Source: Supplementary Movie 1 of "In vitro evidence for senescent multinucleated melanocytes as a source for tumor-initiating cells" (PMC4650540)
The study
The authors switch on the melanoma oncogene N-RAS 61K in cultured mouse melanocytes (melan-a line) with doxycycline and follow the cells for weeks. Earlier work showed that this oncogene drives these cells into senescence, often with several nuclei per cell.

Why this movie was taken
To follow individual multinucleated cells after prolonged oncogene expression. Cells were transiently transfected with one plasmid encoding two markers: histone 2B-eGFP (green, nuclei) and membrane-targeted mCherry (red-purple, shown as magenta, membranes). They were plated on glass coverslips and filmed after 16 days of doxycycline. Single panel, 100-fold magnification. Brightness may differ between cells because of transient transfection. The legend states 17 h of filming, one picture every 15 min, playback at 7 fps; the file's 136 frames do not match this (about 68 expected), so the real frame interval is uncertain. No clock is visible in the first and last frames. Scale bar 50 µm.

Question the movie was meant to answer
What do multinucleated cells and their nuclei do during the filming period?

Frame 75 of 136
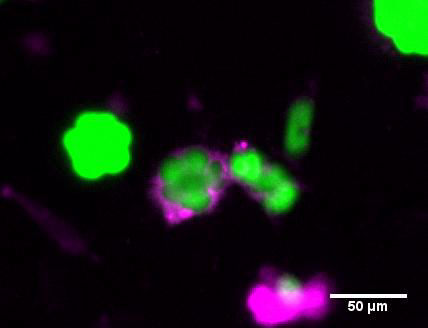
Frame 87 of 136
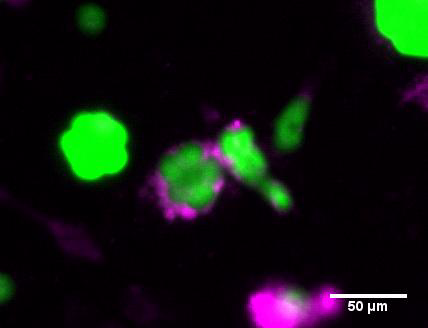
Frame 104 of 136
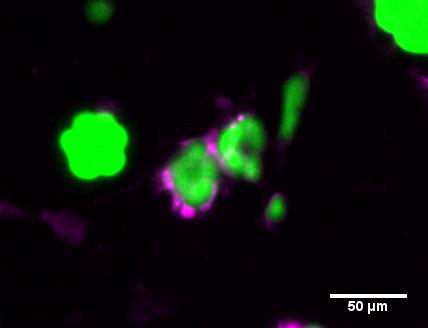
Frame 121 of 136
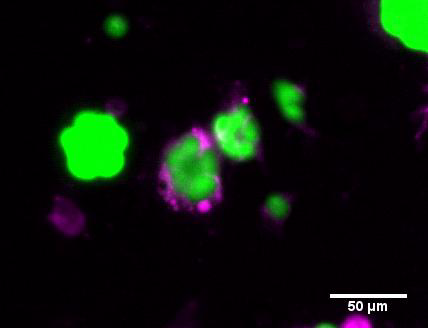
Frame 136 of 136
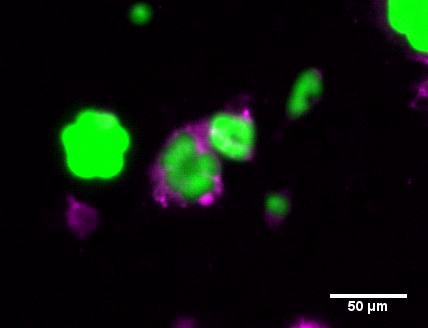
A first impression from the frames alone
A multinucleated cell pinches off a small nucleated body without mitosis. Seen: the neighbour lines up its nuclei (75), tapers (82), leaves a small chromatin bead on a thinning neck (85-93), loses the chromatin link by about 97, and the body stays separate with its own membrane mCherry through 136. H2B-eGFP shows no chromosome condensation, metaphase plate or paired anaphase masses. Established: division normally needs condensation and a spindle; budding of mononuclear cells from polyploid cells has been described in other systems. Inference: traction-driven partition of an interphase nucleus lets a cell thought to be arrested release a mononuclear descendant. This is one event in one cell.

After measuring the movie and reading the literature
Giant cell buds off a small nucleated piece
One multinucleated, oncogene-driven pigment cell stretches out and pinches off a small membrane-wrapped body holding at most about a tenth of its labelled chromatin, with no visible mitosis; this is the very event the authors filmed and arrowed in their Figure 2b.

First, the limits. This is one completed pinch-off in one cell, and tests for nuclear envelope, spindle, force and long-term fate cannot be run on this file.

A melanocyte forced into senescence by N-RAS can carry many nuclei. Here one such cell, touching a larger multinucleated neighbour, stretches, narrows at its free end and leaves behind a small chromatin-containing body. The first reader saw this correctly. The chromatin link weakens from frame 84 and is gone by 98; a thin membrane strand outlasts it by a few frames. The body keeps a membrane rim and remains separate to the last frame. It is about 10 µm across and holds at most about a tenth of the labelled histone, a bound because the parent is overexposed.

Mitosis looks absent. In Movie 2a, at nearly the same scale, a small cell shows spiky condensed chromatin for about eight frames and then an anaphase pair. Nothing like that appears here, and fine texture shows no peak at scission, though it is slightly raised earlier. Matching Figure 2b by eye gives 15 minutes per frame, so a two-hour mitosis should not slip through. The file then spans about 34 hours, and the last panel, labelled 6h15, falls nearer 11 hours.

Some results count against a strong reading. The same cell drew out another lobe earlier, nearly parted it at frames 17-20, then took it back: one of two separations led to release. The end mass already had a dip in front of it at frame 62, so a small ready-made nucleus may have been carried out rather than a lobe torn. Movie 2 does not repeat the event; its small cell is already in mitosis while touching the giant cell. The bead never divides in about 9.5 hours, so a shed, inviable fragment remains possible. Traction is a guess.

Novelty is minimal. Figure 2b arrows this very bead, and the text describes cytokinesis in the right-hand cell and budding of small mononuclear cells. The Discussion cites neosis, defined elsewhere as nuclear budding with an intact envelope. Supplementary Figure 2C shows small cells beside giant ones, without budding. Live imaging of giant ovarian cancer cells shows budding and nuclear fission. What is left is a check on condensation, one reversed separation and a timing discrepancy. Observation confirmed, interpretation partly supported, interest low.

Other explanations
Share of the 0.75 above: a discrete small nucleus carried out in cytoplasm (about 0.40) or a lobe torn from a nucleus (about 0.35). For the discrete nucleus: multinucleated parent; a persistent dip in front of the end mass from frame 62 (0.58-0.79); the first lobe parted and rejoined like a movable unit. For tearing: chromatin-bright neck at 85-92 and shrinking bead. Saturation, blur and overlap leave both open.
Outside it: 1) Shed dying or inviable fragment (about 0.12). For: a quarter the area of a solo nucleus, dim rim, no division. Against: no fragmentation for 38 frames.
2) Separate small cell lying over or under the parent (about 0.09). For: 2D projection, saturation; in Movie 2 a small cell does overlap a giant one. Against: no arriving cell seen, shared green and membrane neck.
3) Ordinary mitosis missed (about 0.03). Against: visible positive control and 15 min interval.
4) Focus, bleaching or splice artefact (about 0.01). Bead signal is stable and frames continuous.

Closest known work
PMC4650540 (source, opened): the same event. PMC5177773 (opened), nearest outside paper: H2B and tubulin live imaging of paclitaxel-induced giant ovarian cancer cells; nuclear budding, fission and cytofission, with stained giant cells showing no spindle and no envelope breakdown; about 4 h to bud; daughters later divide. Differs in cell, trigger, and a focal condensation at the start of budding. PMC1664585 (opened): neosis review; senescent multinucleate cells bud mononuclear Raju cells (6-8 µm) with the envelope intact, seen by video; the mother is said to die, while here it persists to the end. PMC11394378 (opened): review of amitosis. PMC3858113 (abstract only): budding progeny of giant cancer cells. Left as new: only the frame-by-frame check for condensation, the reversed first separation, and the timing discrepancy.

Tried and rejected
Ploidy from bead brightness against other cells: rejected, transient transfection makes brightness cell-specific. Chromatin conservation: only a bound, since the parent is saturated. Axis profile to separate a torn lobe from a discrete nucleus: undecided, dip 0.58-0.79 before pinching, with the end mass clipped. Texture metric: supportive only; baselines differ between movies and it is mildly raised at 82-86. Link tracking of the first lobe after frame 40: rejected, box misses the lobe. Parent segmentation before frame 110 merges with the central cell. Figure 2b match was by eye, as the figure file was not available in Python. Searches for traction-driven cytofission gave nothing closer than PMC5177773.

